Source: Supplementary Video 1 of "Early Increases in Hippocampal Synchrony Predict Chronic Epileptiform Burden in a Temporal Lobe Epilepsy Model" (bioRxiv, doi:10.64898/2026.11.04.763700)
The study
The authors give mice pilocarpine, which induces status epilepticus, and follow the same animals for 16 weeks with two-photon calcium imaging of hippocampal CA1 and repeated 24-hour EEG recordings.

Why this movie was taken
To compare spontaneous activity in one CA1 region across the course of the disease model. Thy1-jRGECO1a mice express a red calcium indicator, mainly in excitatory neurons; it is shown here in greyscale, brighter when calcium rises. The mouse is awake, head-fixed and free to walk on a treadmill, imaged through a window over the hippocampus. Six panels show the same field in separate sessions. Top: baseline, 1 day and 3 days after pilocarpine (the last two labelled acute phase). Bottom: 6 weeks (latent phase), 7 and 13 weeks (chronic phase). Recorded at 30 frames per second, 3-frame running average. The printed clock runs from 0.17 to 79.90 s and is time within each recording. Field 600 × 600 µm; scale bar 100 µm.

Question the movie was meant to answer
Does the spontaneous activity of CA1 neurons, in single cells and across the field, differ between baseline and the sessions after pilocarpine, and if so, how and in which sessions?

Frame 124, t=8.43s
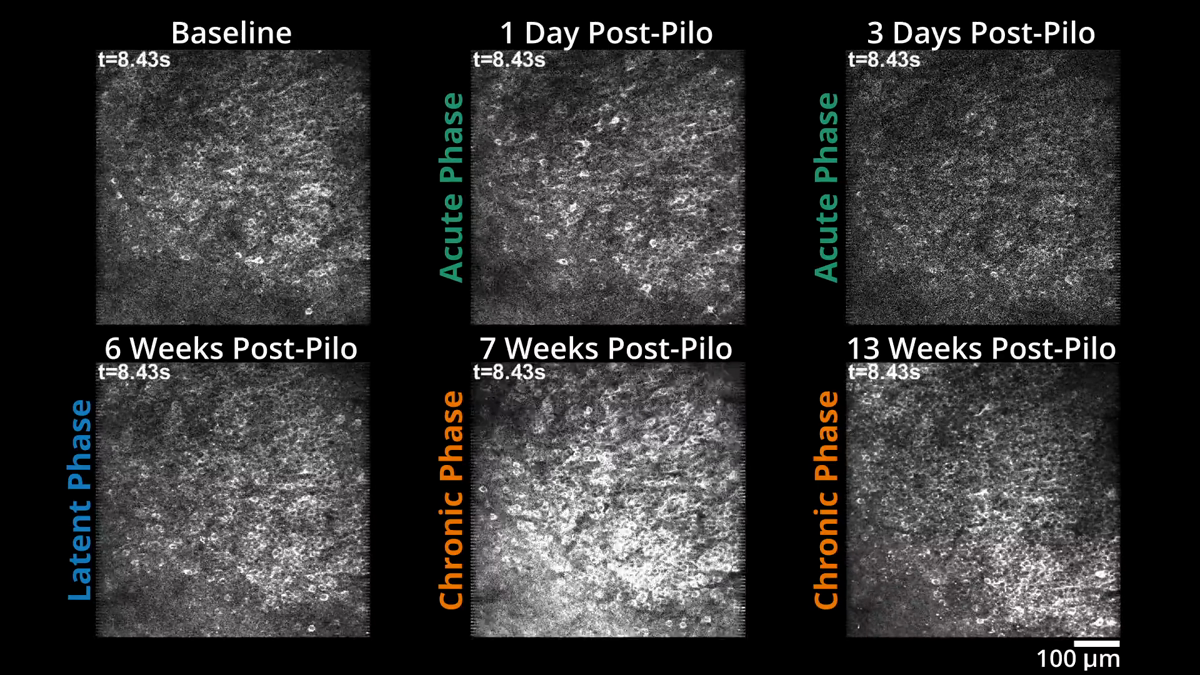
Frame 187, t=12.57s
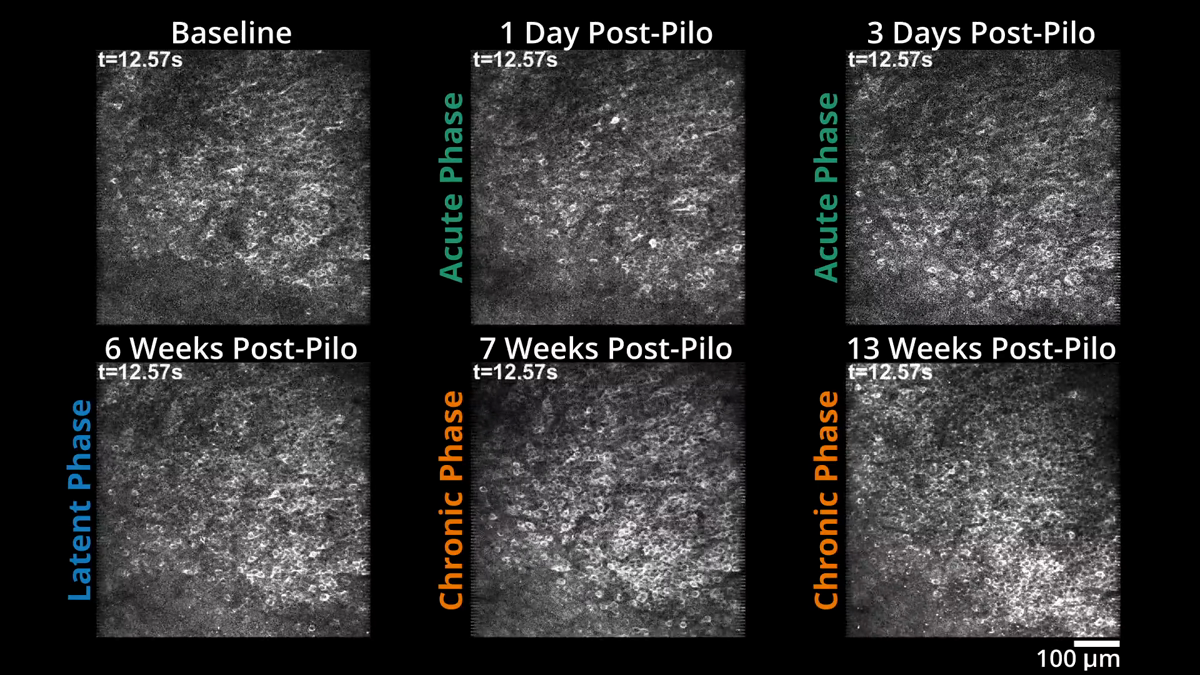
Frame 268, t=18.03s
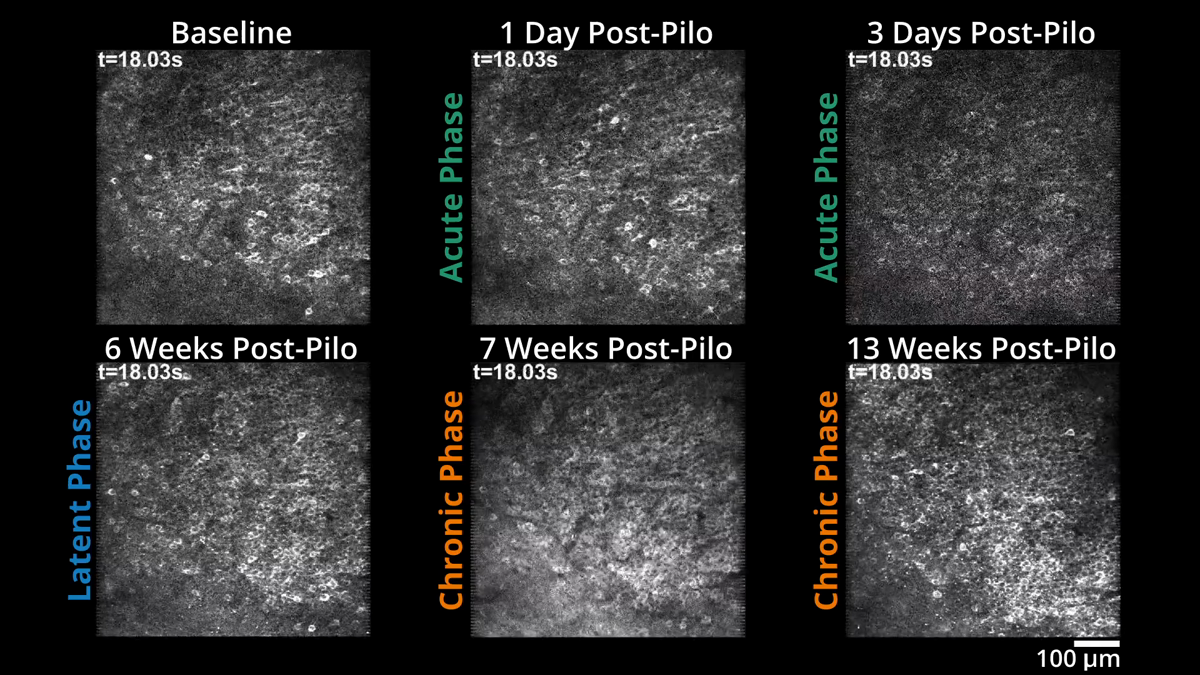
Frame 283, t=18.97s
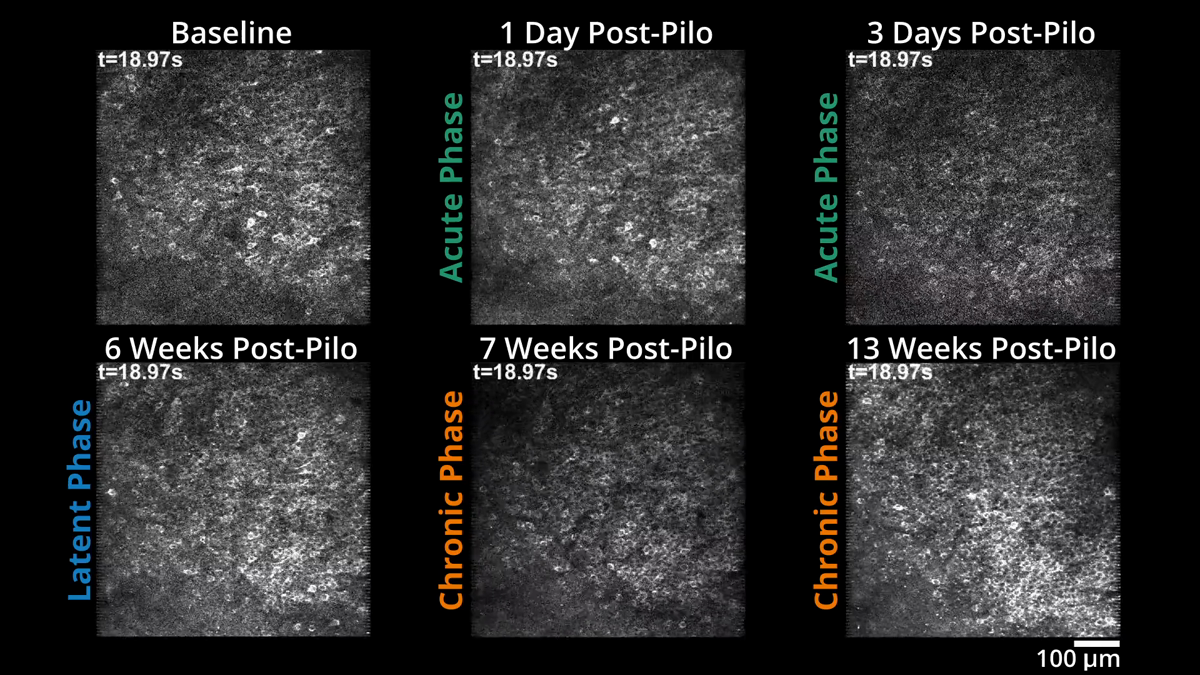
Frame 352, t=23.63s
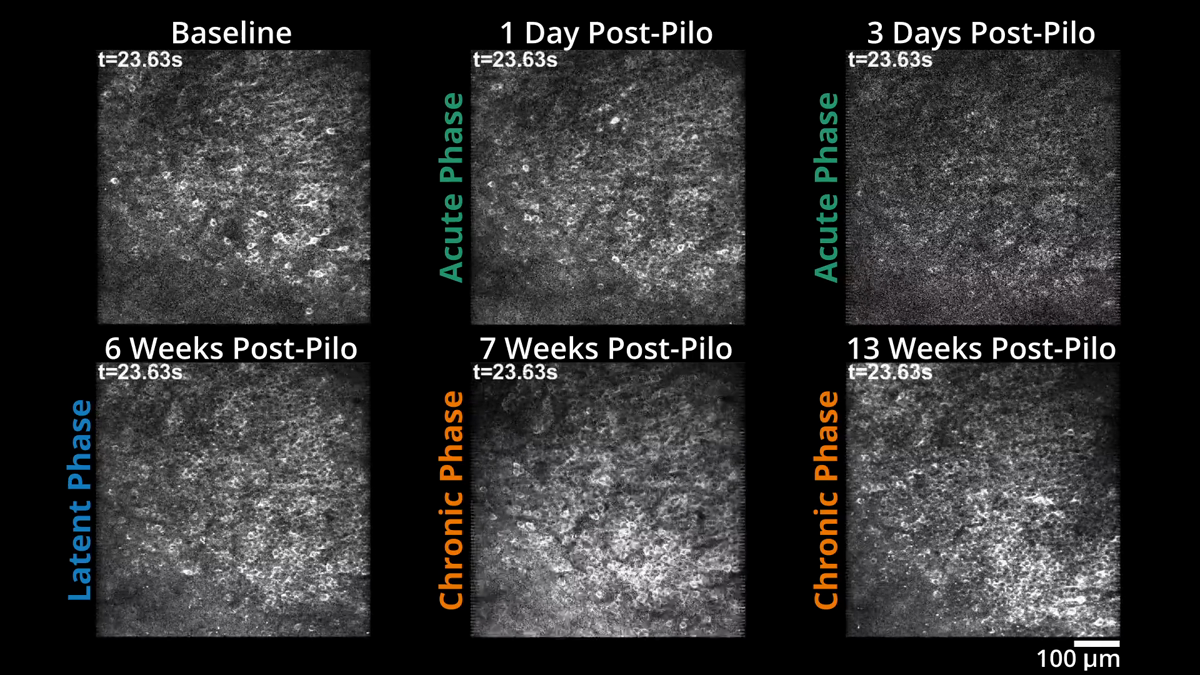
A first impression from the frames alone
The same few neurons seem to fire alone in gap after gap between bursts. Seen: one soma in the right-central layer stands out against a dim field at 6.97, 52.57, 66.30 and 77.63 s, at what looks like the same position each time. A soma near the upper margin appears at 6.97, 66.30 and probably 45.23 s. Another, lower right, appears at 13.77 and 66.30 s. The earlier notes called these isolated cells with changing membership and did not ask whether individuals return. Inference: the inter-burst network may have a small privileged set that recovers first, is intrinsically excitable, or escapes post-burst inhibition. Highly connected hub cells are known from other epileptic and developing hippocampal networks, but place-related firing or a few interneurons could look the same. Position was matched by eye on contact sheets, so identity is probable rather than shown.

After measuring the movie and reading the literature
Same few neurons co-fire between epileptic bursts
In one recording from an epileptic mouse hippocampus, the same nine scattered neurons tend to light up together in the quiet gaps between whole-field bursts (three or more of them in 15 of 19 quiet windows); what kind of cells they are, and why they do it, is untested.

What cannot be settled comes first: there is no treadmill speed, interneuron label or stimulation in the movie, so cause and cell type are untested, and the main evidence is one 80 s recording.

Between the whole-field bursts at 7 weeks, CA1 is nearly dark. The first reader noticed one soma returning in gap after gap. It does: the right-central cell keeps its position and outline at 4 of 4 stated times, rising from 82 to as much as 160 grey levels while its surround stays flat. The upper-margin and lower-right sightings each mix two cells, all of which recur.

'Alone' is wrong. Nine scattered cells fire together: mean pairwise correlation 0.63, against at most 0.10 for shuffled traces and 0.015 among other active cells. Three or more are co-active in 15 of 19 windows. The nine were chosen for recurring, so I checked split halves: 7 of the 10 most active candidates in the first half stay in the top ten, 3 do not. Beyond the few top cells, repeats are no commoner than chance. Other cells fire in separate small events.

Focus shift is unlikely: transients are mostly positive and the rest of the image hardly changes, though a few spots darken and small shifts grow during events. Video 2 repeats the co-activation in about five cells, but recurrence there equals the chance maximum. The same positions are co-active in none of the other five sessions, of which only 6 weeks aligns well.

I favour a shared drive to interneurons or movement-related neurons (about 55 %): larger event footprints, weaker burst responses, and image shifts during events. Against it stand a mainly excitatory indicator, a non-significant size test on the nine cells, equal eccentricity and solidity, and no significant motion link in Video 2 after masking. A pyramidal assembly is a real alternative; co-active assemblies exist in all six panels.

The pacemaker idea is weak: core activity peaks 1.6-0.4 s before the burst in 7 of 11 gaps (p=0.015, window chosen after viewing) but in 2 of 9 in Video 2 (p=0.08), with no lead inside bursts.

The source paper plots scattered high-rate cells in Supp. Fig. 5e and sparse gap firing in Fig. 2c without asking whether the same cells return together. Figs 1, 4-6 were not opened. Correlated interneuron networks in healthy CA1 make this a new case of a known kind.

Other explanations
1. Pyramidal ensemble: replay, place or running assembly, or escape from post-burst inhibition (about 30 %). For: excitatory reporter; shape overlap with other cells; co-active assemblies exceed shuffle in 6 of 6 panels, so co-activity as such is ordinary. Partly against: more pairs persist across halves at 7 weeks (148, 130) than at 1 day (103, 100) or baseline (38, 40), but the 7-week count is inflated by a raised r among all pairs (about 0.1).
2. Hub or pacemaker cells that start bursts (about 10 %). For: activity raised 1.6-0.4 s before bursts in 11 usable gaps (p=0.015, window chosen after viewing); the peak lies in that window in 7 of 11 gaps. Against: outside it in 4 of 11; in Video 2 p=0.08, with an active peak in the window in only 2 of 9 gaps and no activity in one; no lead inside bursts (-0.01 to +0.02 s, coarse at 7.5 Hz).
3. Focus shift or motion making cells appear (about 5 %). For: slightly larger shifts in events, 7 negative blobs. Against: indicator-like rise and decay, different cells in other events, masked similarity almost unchanged.
4. Chance repeats: very unlikely for the top cells at 7 weeks; not excluded for recurrence in Video 2.

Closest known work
Nearest opened: PMC11501041. In healthy awake mice CA1 interneurons have higher pairwise correlations than pyramidal cells and form a functional network. Same: a strongly co-active minority in CA1. Differs: no epilepsy, no bursts.
PMC10615848 (opened): extracellular GABA and interneuron firing rise before interictal events. Same: possible pre-burst timing. Differs: slices, bulk signal.
PMC13393760 (opened): NDNF interneurons recruited during interictal spikes and seizures, not between.
Muldoon et al. (not opened; only as summarised in the source): interictal events in chronic pilocarpine mice recruit 33 % of stratum oriens cells and 0.6 % of pyramidal-layer cells; same model and sparse events, but EEG-triggered.
PMC6245730 (abstract opening only): interneuron activity before ictal onset. PMC7708476 (abstract opening only): granule-cell ensembles.
Left as new: individual cells returning together in gap after gap between optical bursts in chronic epileptic CA1, in one recording.

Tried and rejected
Field-wide focus or drift as the source. Chance repeats for the top 7-week cells. Shape as proof of interneurons: area differs, eccentricity and solidity do not. A lead within bursts: none at this frame rate. Following the cells from baseline: alignment adequate only at 6 weeks. Matching Video 2 to this field: no clear peak. Recurrence above chance in Video 2: not shown. First alignment script failed. First Video 2 analysis was swamped by burst tails and redone. An apparent Video 2 motion link (rho 0.36) fell to 0.21, p=0.08, when active cells were masked.

